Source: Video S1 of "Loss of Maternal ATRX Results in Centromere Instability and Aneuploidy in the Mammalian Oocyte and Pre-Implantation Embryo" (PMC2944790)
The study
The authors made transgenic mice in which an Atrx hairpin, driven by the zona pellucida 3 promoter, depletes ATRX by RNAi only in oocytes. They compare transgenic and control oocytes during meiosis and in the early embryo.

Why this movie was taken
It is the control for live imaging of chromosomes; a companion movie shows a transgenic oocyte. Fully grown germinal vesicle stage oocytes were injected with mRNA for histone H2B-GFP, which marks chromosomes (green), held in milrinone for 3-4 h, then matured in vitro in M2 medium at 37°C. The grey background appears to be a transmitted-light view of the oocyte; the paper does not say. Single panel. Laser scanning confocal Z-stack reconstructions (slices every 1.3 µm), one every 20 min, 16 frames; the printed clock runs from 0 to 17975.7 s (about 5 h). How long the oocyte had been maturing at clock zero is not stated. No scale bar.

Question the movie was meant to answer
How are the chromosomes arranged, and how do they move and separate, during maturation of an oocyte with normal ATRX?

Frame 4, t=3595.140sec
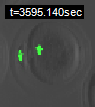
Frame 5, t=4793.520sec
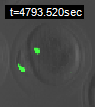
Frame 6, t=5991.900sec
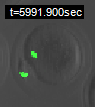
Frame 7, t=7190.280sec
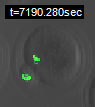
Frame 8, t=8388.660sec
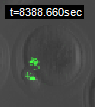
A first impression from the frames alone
The retained set follows the polar body around the oocyte with a delay, then uncouples as the chromosomes gather. Seen: the polar body chromosomes make their largest shift between frames 4 and 5, while the retained set barely moves that way. The retained set then shifts in the same rotational sense in each step from frame 5 to frame 9, bringing the sets closest at frames 8-9. Between frames 9 and 10 the polar body moves on while the retained set stops and edges back. Uncoupling coincides with the loose patches rejoining the group and a band starting to form. Inference: a compliant tether, such as a midbody or cortical actin, could pull the retained set until it is cut or the new spindle anchors elsewhere. Slow cortical or cytoplasmic flow with different delays in the two cells is an alternative. Simple rigid rotation does not give a lag followed by opposite motion. One oocyte, projected positions and 20-minute sampling limit this.

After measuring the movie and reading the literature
Egg chromosomes swing back beside the polar body
In one control mouse egg, the chromosomes kept inside turned the same way as the newly expelled polar body for about 80 minutes and then parted from it, but they were returning to the angle where division began, and whether the polar body pulled them is untested.

First, what is missing. A tether can be shown only by marking or cutting the link between the two cells. This movie marks chromosomes alone, every 20 min, in one control oocyte. Cause is untested.

What is seen, in 1 of 1 control oocyte. The movie begins at 10 h of maturation. After correction for stage drift, the polar body chromosomes swing 21 deg around the oocyte between frames 4 and 5 while the retained set barely turns. The retained set then turns 14, 15, 8 and 3 deg in the same sense up to frame 9. Between frames 9 and 10 the polar body chromosomes go on by 12 deg and the retained set turns back 4 deg. This holds in 6 of 6 reference choices and across thresholds.

The delay is less secure. The polar body has edges of its own in transmitted light. Its chromosomes move further than its body between frames 4 and 5 (21 against about 6-8 deg), so much of the apparent lead is movement inside the polar body. Over frames 5-9 the body midpoint and the retained set turn by similar amounts. This rests on a constrained edge search, made after a free search failed; frames 4-5 are uncertain, and the leading edge alone fits less well. A short lead by the polar body remains possible.

The word 'follows' is also doubtful. The retained set had first been carried the opposite way. By frames 8-9 it is back at the angle of the metaphase I plate (22-25 against 21-24 deg) and it stays at 18-27 deg while the polar body chromosomes reach about 60 deg. Against this, the oocyte-rim reference leaves it 5-6 px and about 13 deg short, and it ends further from the centre than the plate. The return is in angle only.

I favour displacement and recoil at about 50%, with a midzone or midbody bridge as the chief rival and possible partner: such bridges exist at telophase I. In-plane roll is small by texture, out-of-plane roll is open. The transgenic movie, 0 of 1, is not a fair test, though its retained set approaches with no polar body lead.

The paper prints five of these frames in Figure S3, and the passages I read do not mention this motion. Post-anaphase spindle movement, telophase bridges and spindles displaced from the polar body are known. What is left is one oocyte's time course joining them.

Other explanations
1. Spindle-midzone/midbody bridge couples the cells and is lost at 9-10. About 25% as the main cause; compatible with recoil. For: similar steps over frames 5-9 (+13, +12, +6, +4.5 for the polar body midpoint; +14, +15, +8, +3.4 retained), closest approach, then parting; a bridge is known at telophase I. Against: no bridge visible; the stop is at the plate angle; the match needs a constrained edge fit and is poorer with the leading edge alone. Test needed and not possible here: label or cut the midbody.

2. Whole-oocyte roll within the zona. About 10%. Texture gives 0 to -2 deg per step for frames 5-9, and -6 to -10 ambiguously at 4-5 (same sense as the polar body); imposed rotations of 6, 12, 20 deg are recovered as 4-8, 10-14, 20. Streaks bias toward zero, and one long pair (frames 4 and 9) gave +18 with poor correlation (0.33). Roll out of the plane is not excluded.

3. Cortical or cytoplasmic flow with delays, or a combination. About 15%. Not tested: no flow marker, 20 min sampling.

4. Drift, segmentation or splice as sole cause. Under 1%: drift 3.5 px, centroid changes about 1 px, clock regular. Projection in z remains a limit.

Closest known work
Nearest: PMC6168559 (opened, passages): mouse meiosis I; spindle moves and membrane protrudes after anaphase onset. Same stage and geometry; passages read do not follow the retained set or polar body after extrusion.

PMC7341875 (opened, passages): control anaphase spindles elongate about 7 um and speed up. Supports the displacement; no return measured in what I read.

PMC6439061 (opened, passages): human telophase I has a microtubule bridge to the first polar body before the MII spindle forms. Same proposed link; no co-movement.

PMC11645447 (opened, passages): human MII spindle 0-180 deg from the polar body. Same end state; static.

PMC7760350 (opened, passages): ascidian midbody remnant tethers PB1 via PB2; other animal and stage.

PMC10979585 (opened, passages): KIFC3 at mouse telophase I midbody; no motion.

PMC3179692 (opened, passages): spindle rotation at second polar body extrusion.

PMC5430445 (opened, passages): MII oocytes; not this interval.

PMC9820079 (opened, passages): spindle-polar body angle for ICSI timing; nothing on motion found.

PMC8448345 (abstract only): meiosis II rotation.

Left as new: the time course in one mouse oocyte of turn-away, return and parting between telophase I and metaphase II.

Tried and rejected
Drift as the cause: removes 3.5 px, not the pattern. Six reference/centre choices: same pattern. One-frame lag with PB chromosomes: r 0.43-0.51, p 0.09-0.13, not convincing.

My earlier statement that body and retained set match almost step for step was too strong: it used one edge setting. A free edge search over 36 settings failed; the constrained search supports similar turning over frames 5-9, leaves frames 4-5 uncertain, and with the leading edge alone the fit is looser. My earlier 'returns to within 1.5-3 px' holds only in the neighbour frame; the rim frame gives 5-6 px, and the circle fit shows return in angle but not in radius.

Roll: little in-plane, controls recovered. Early drift run gave false zeros from a zero start, replaced by a check. Edges fail in frames 15-16. S2 late drift uncertain, as its two landmarks disagree.

